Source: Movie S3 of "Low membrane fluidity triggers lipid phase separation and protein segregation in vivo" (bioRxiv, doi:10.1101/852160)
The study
The authors change the membrane fatty acid composition of living Escherichia coli and Bacillus subtilis, and test how membrane fluidity affects cell functions and the behaviour of membrane proteins.

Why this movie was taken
It is the wild-type E. coli (strain MG1) part of a single-molecule tracking experiment; Movie S4 shows the temperature-sensitive fabA(Ts) strain in the same conditions. Genotype is not printed in the frames, so identification rests on the caption and file order. ATP synthase (FOF1), an inner membrane protein complex, carries mNeonGreen (mNG) on subunit a, expressed from the chromosome. Lines are computed trajectories of single complexes (only those with at least 5 consecutive frames), accumulating over time; colours appear only to separate trajectories. Four panels: grown at 30°C (top left), or shifted from 30°C for 120 min to 33°C (top right), 37°C (bottom left) or 40°C (bottom right). All were imaged by TIRF at room temperature, 30 frames per second. The movie bins 2 frames and plays at 15 per second; the printed counter gives frame number, not time. Scale bar 1 µm.

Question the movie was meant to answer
How do single ATP synthase complexes move in the membrane of wild-type cells after growth at different temperatures?

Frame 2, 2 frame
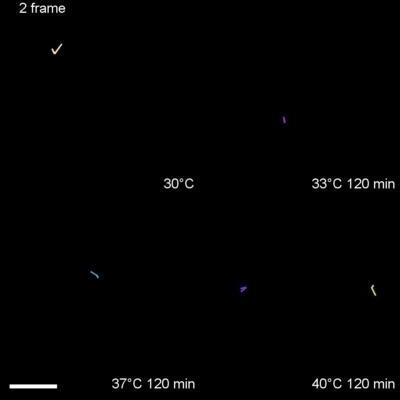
ATP synthase is diffusing in the inner membrane of living E. coli, and each short line is the path of one complex so far. The FO part, which includes labelled subunit a, spans the bilayer, while F1 projects into the cytoplasm. Protons driven inward by the respiratory proton gradient pass through FO at the interface of subunit a and the c-ring, turning the rotor that drives ATP synthesis in F1. The complex also wanders sideways, at a rate set by the viscosity of the surrounding lipid, by protein crowding and by its own size.

In other work, E. coli grown warmer makes fewer unsaturated fatty acids, keeping fluidity roughly constant at growth temperature. Because all cells here are imaged at room temperature, the panels compare the membranes that growth built, rather than the direct effect of heat. Warm-grown wild-type membranes might therefore be somewhat stiffer here, but should probably still let the complex move.

Only one complex is traced at 30, 33 and 37°C and two at 40°C, each covering roughly 0.1–0.3 µm, some with sharp turns. Such turns fit thermal diffusion, although localisation error contributes to the smallest steps. The cell outlines are not yet revealed, and so few steps cannot rank the temperatures.

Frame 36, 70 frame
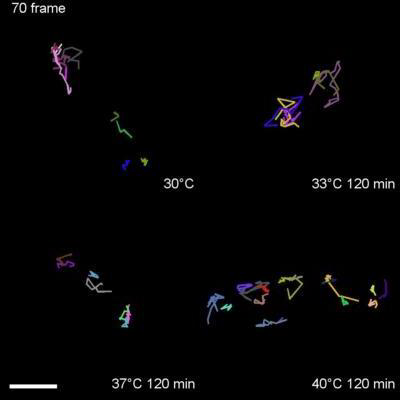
ATP synthase remains mobile in the inner membrane at all four growth temperatures. In about 2.3 s, successive complexes retrace overlapping patches of membrane in turning, doubling-back paths, as thermal diffusion would produce. At 33°C, one path came to span nearly 1 µm within about a dozen frames (0.4 s). A complex from 40°C-grown cells also made long excursions, supporting the earlier guess that warm-grown wild-type membranes still permit movement.

Other complexes stay within 0.2–0.3 µm at 30°C and 40°C, so mobility varies more within a panel than the growth temperature alone could explain. Crowding or transient association might hold some back, but brief observation before bleaching also keeps tracks small, and motion around the curved envelope is foreshortened or lost from the TIRF field.

The paths now line up as elongated bands, roughly 4 by 1 µm at 40°C, probably following the rod-shaped cells. More tracks at 40°C means more complexes detected, not faster diffusion.

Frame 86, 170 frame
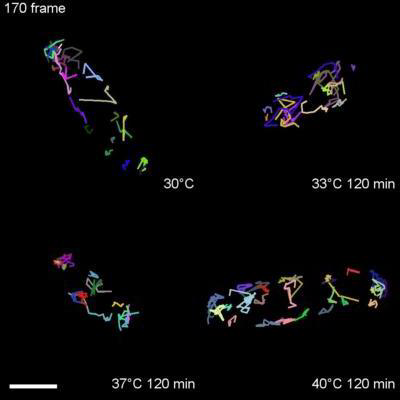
ATP synthase keeps exploring the inner membrane at every growth temperature. Over about 3.3 s, new tracks fill gaps in the 30°C band (now about 3.5 µm long), while at 33°C one complex crosses the narrow gap between two patches, so both probably share one continuous membrane with no closed septum between them.

At 37°C, a complex travels about 1 µm within about 0.5 s; later tracks near the place where it ended stay within roughly 0.3 µm. Mobility therefore differs even within one small region, perhaps through local crowding, brief association or simply the chance spread of short random walks.

At 40°C, one complex moves crosswise over roughly 0.6 µm, about half the cell's width, then turns back, whereas those along one side follow its long axis, as expected where the curved membrane is seen nearly edge-on. This membrane clearly remains fluid enough for movement, but the tracks give no temperature ranking. The straight 0.8 µm segment at 30°C is suspiciously long for such a large complex and may join two molecules.

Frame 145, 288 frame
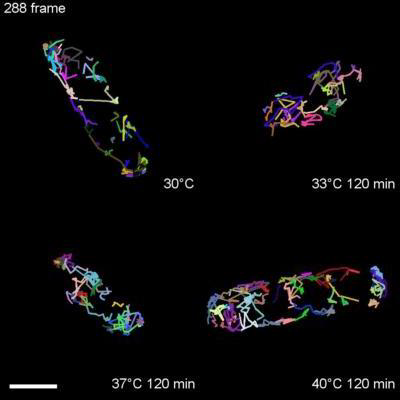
ATP synthase now links regions that had looked separate, showing continuous inner membrane across much of each cell. Over about 3.9 s at 37°C, one complex joins the isolated cluster at one end to the rest of the cell, so that cluster was not a separate compartment. At 33°C, more tracks fill in around the junction between the two patches, in keeping with the earlier reading of one membrane.

Along the cell sides at 30°C and 40°C, new paths extend roughly 0.8–0.9 µm. They look directed, but diffusion over a wall seen edge-on would be flattened into such lines, so no transport motor is needed. At 30°C, one complex hovers in a small patch for about half a second, then covers most of its path in about 0.2 s. Another path gains nearly 0.9 µm within two camera frames. In other work even the smaller membrane protein TatA diffuses at only about 0.13 µm²/s (PMC4276291), so that stretch probably joins different complexes. Meanwhile, one complex at 33°C and another near a 40°C pole keep folding back within about 0.5 µm.

No track crosses the narrow gap before the other end at 40°C; sparse sampling or a forming septum could explain it. Movement at both temperature extremes argues against a frozen membrane after warm growth, but still does not rank diffusion rates.

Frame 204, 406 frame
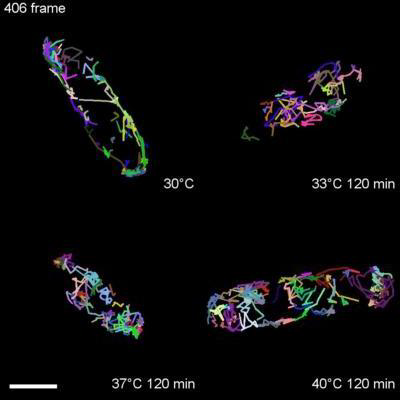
ATP synthase now crosses the last narrow gap before the pole at 40°C: one complex moves out through it and back, rounds the cell end and crosses it again, covering about 1 µm in roughly 1.2 s. Sparse sampling therefore explains the gap better than a closed septum, although an incomplete constriction would still let complexes pass.

At 30°C, two long paths follow one another along the less-sampled side, the first covering nearly 1 µm in about 0.4 s and the second about 1.6 µm in about 0.7 s, and tracks now trace most of the cell's edge. At the 0.13 µm²/s found for the smaller protein TatA in other work (PMC4276291), a complex would typically spread only about 0.4 µm along a line in 0.7 s, so the longer path may join more than one complex. The centre stays sparse, probably because edge-on membrane packs more area into the projection and foreshortened motion is easier to link.

Meanwhile, complexes at one 37°C pole stay within about 0.3 µm; the curved cap, crowding or chance could each hold them there. A lone track beyond the 33°C band may mark more of that cell or a neighbour, since no path connects it. Mobility still varies as much within cells as between temperatures.

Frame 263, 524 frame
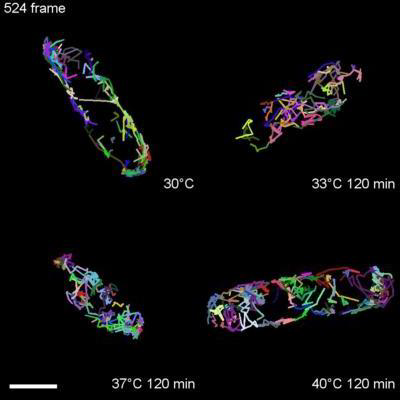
ATP synthase now fills in more of the 33°C cell. Over about 3.9 s, one complex moves from near the once-lone track toward the main band, another then works outward from the band until the two paths meet end to end, and a third folds back within about 0.5 µm at the outlying end. The lone track therefore more likely belongs to this cell, now traced for about 3 µm. No single complex crosses the whole stretch, so a neighbouring cell touching its end remains possible.

At 40°C, a complex travels roughly 0.6 µm along the cell's side near one pole within about 0.7 s, and fresh paths fill a gap on the opposite side. At 30°C, complexes near one end double back within about 0.4 µm, while another path runs along the side. These contrasts still fit one mobile population sampled briefly on a curved membrane. Warm growth has not immobilised the complex, though a modest viscosity difference would be invisible here without measuring displacements across many cells.

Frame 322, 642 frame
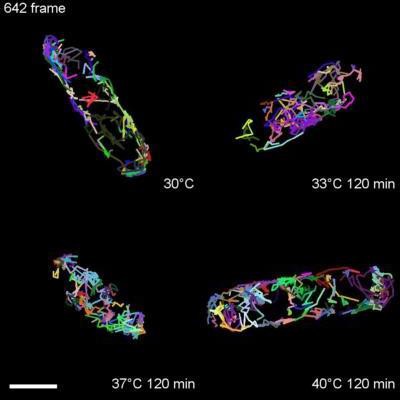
ATP synthase now crosses the poorly sampled middle of the 30°C cell: within about 1.1 s one complex comes in from one side, wanders almost to the opposite side and part of the way back, ranging over about 1 µm, and another folds back within about 0.3 µm. That membrane is therefore open to the complex, and its earlier emptiness reflected sparse sampling rather than exclusion.

At 33°C, one complex turns back repeatedly for about 1.5 s, covering a patch up to 1 µm long. Because it lasts longer than most, it shows that doubling back need not mean tethering: repeated random reversals can spread slowly outward. A second complex then travels about 0.9 µm along the cell's side in about 0.6 s, linking the main band to the outlying end, so a single cell is now much the likelier reading.

At 40°C, a path curves around one pole for about 0.8 µm, so the cap is no barrier. Mobility persists after warm growth, but these few cells still cannot rank diffusion rates.

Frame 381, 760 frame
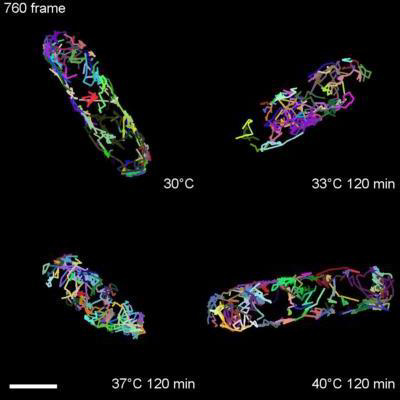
ATP synthase moves freely between the edge-on wall and the membrane facing the coverslip at 30°C. One complex starts near midcell, zigzags out to one side over about 0.9 µm and then lingers along that side, all within about 0.7 s. Another follows the opposite side lengthwise away from midcell, then drifts inward and folds back, covering about 0.8 µm in 0.8 s. Passage in both directions supports the view that straight side paths are random walks seen edge-on, rather than directed transport.

At 37°C, several complexes explore one poorly sampled pole, extending the traced membrane by about 0.2 µm, and a looping path similarly extends one end at 33°C. E. coli cannot elongate this much in about 4 s, so the earlier outlines fell short of the true cell ends. Another 33°C complex works along the side for about 0.7 µm, folding back on the way.

Few new paths appear at 40°C; bleaching of the labelled pool or chance could explain that, and it does not show slower diffusion. Mobility persists in all four cells, still without a ranking.

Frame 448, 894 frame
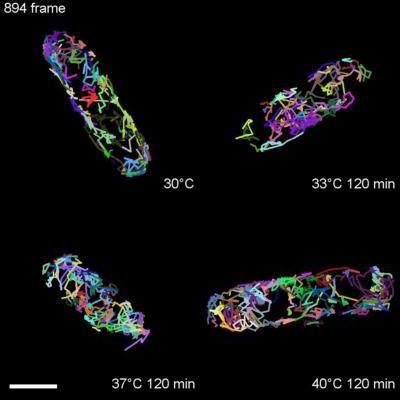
ATP synthase keeps wandering in the inner membrane at 30, 37 and 40°C. Over about 4.5 s at 30°C, one complex leaves the side near a pole and folds back within roughly 0.4 µm, another makes a sharp V-shaped turn just inward of it, and a third covers a small patch near midcell, all consistent with short random walks.

At 40°C, several complexes add paths at midcell, along both sides and near one pole, where one loops through about 0.5 µm. The lull noted there earlier was therefore probably chance, since the visible pool was not exhausted. The 33°C cell gains no new tracks at all. It had been adding one every half second or so, which makes chance an unlikely explanation; exhaustion of its unbleached label or an earlier end to that recording fits better, and its membrane need not have stiffened.

At 37°C, a path of about 0.6 µm runs from one pole to beyond the traced outline in about 0.3 s. It may reveal unsampled membrane, but its long, straight outer step could instead be a linking error or involve a neighbouring cell. Mobility still cannot be ranked by temperature.

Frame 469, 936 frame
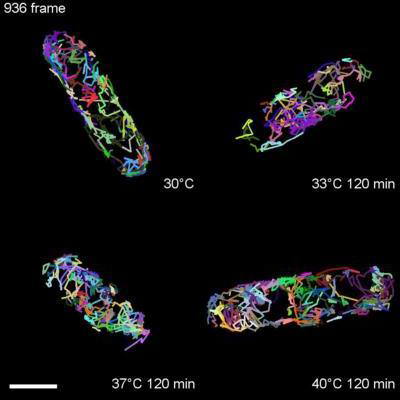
ATP synthase crosses the whole width of the 40°C cell. One complex runs from one side to the other near midcell, about 1 µm, within roughly 0.3 s, then turns along the far side and doubles back over about 0.5 µm in the next half second. If this is one correctly linked complex, its change from crossing to side-hugging supports the idea that random walks are flattened where the curved membrane is seen edge-on. The crossing is fast for such a large complex, however, so a join between two molecules is possible. Another complex then covers about 0.3 µm along the same side. The empty patch beside the crossing path remains unfilled, probably through sparse sampling, though local exclusion cannot be ruled out.

At 30°C, one complex folds back within about 0.2 µm near a pole, and another makes a path of about 0.6 µm near midcell. At 37°C, a complex stays within about 0.2 µm at the side. The 33°C cell has now added no track for about 6.6 s while the other three still do, so its usable label or its recording has probably run out; this says nothing about mobility. The warm-grown membrane is clearly permissive to movement, but the temperatures remain unranked.

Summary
ATP synthase sits in the E. coli inner membrane, where proton flow through FO drives ATP synthesis in F1. Single complexes also diffuse sideways, slowed by lipid viscosity, crowding and their own size. All cells were imaged at room temperature, so the panels compare membranes built during growth.

Only five complexes were traced at first. By frame 170 (about 5.7 s), turning, doubling-back paths marked out parts of elongated cells at all four temperatures. By frame 524 (about 17.5 s), paths traced the cell sides at 30°C and 40°C and linked regions that had seemed separate. By frame 760 (about 25 s), complexes had entered the poorly sampled middle at 30°C and a pole at 37°C. From about frame 738 the 33°C cell added no more tracks, probably because its label or recording ran out. By frame 936 (about 31 s), one 40°C complex had crossed the cell's width. The lengthening outlines reflect accumulated sampling, not growth. Straight paths along the sides are probably random walks over membrane seen edge-on, so no directed transport is needed.

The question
The movie answers this partly. In the cells shown, ATP synthase moves over much of the membrane after growth at every temperature, and warm growth did not visibly immobilise it. Automatically separated tracks have a median span of 0.36, 0.39, 0.33 and 0.39 µm at 30, 33, 37 and 40°C (about 55–90 tracks each), with overlapping uncertainty and no downward trend; under 10% exceed 0.8 µm. The same measure falls from 0.34 µm at 30°C to about 0.15 µm at 37 and 40°C in the companion fabA(Ts) movie, so a large loss of mobility would have been detected. Modest differences in diffusion rate cannot be ranked: there is roughly one cell per condition, some colours and overlaps merge tracks, and projecting motion on a tube lowers apparent diffusion by 25–50% (PMC3183067). Ranking needs displacements from many cells.

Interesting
1. Within one cell, some complexes fold back within 0.3 µm while others travel about 1 µm. In other work GFP-labelled ATP synthase and respiratory complexes form mobile patches 0.3–0.5 µm wide (PMC4082705), so brief confinement is plausible, but chance may be enough. Some of the fastest excursions, such as nearly 0.9 µm in two camera frames at 30°C, are probably linking errors. Confidence in distinct mobility states is low. Test by comparing step distributions with one-state diffusion simulated on a rod-shaped surface, including localisation error and linking errors.

2. A patch roughly 0.4 µm wide beside midcell at 40°C stays almost empty to frame 936, while the complex crosses next to it. It might be a structure that excludes ATP synthase, but sparse sampling is likelier because similar gaps at 30°C filled. Confidence in exclusion is low. Test with longer imaging, fresh label and a uniform membrane dye.

3. Tracks are denser at one 30°C pole (about 1.6 times the rest of that cell), but not clearly at either 40°C pole, and they thin out at the 33°C ends. Polar enrichment is conceivable: in other work cardiolipin domains lie at bacterial poles (PMC5587548), and rotating ATP synthase is enriched in highly curved lipid tubes (PMC10625105), though those are far narrower than a cell pole. Membrane seen edge-on could give the same pattern, so confidence is low. Test with 3D localisation, an unrelated membrane protein and cardiolipin-deficient mutants.

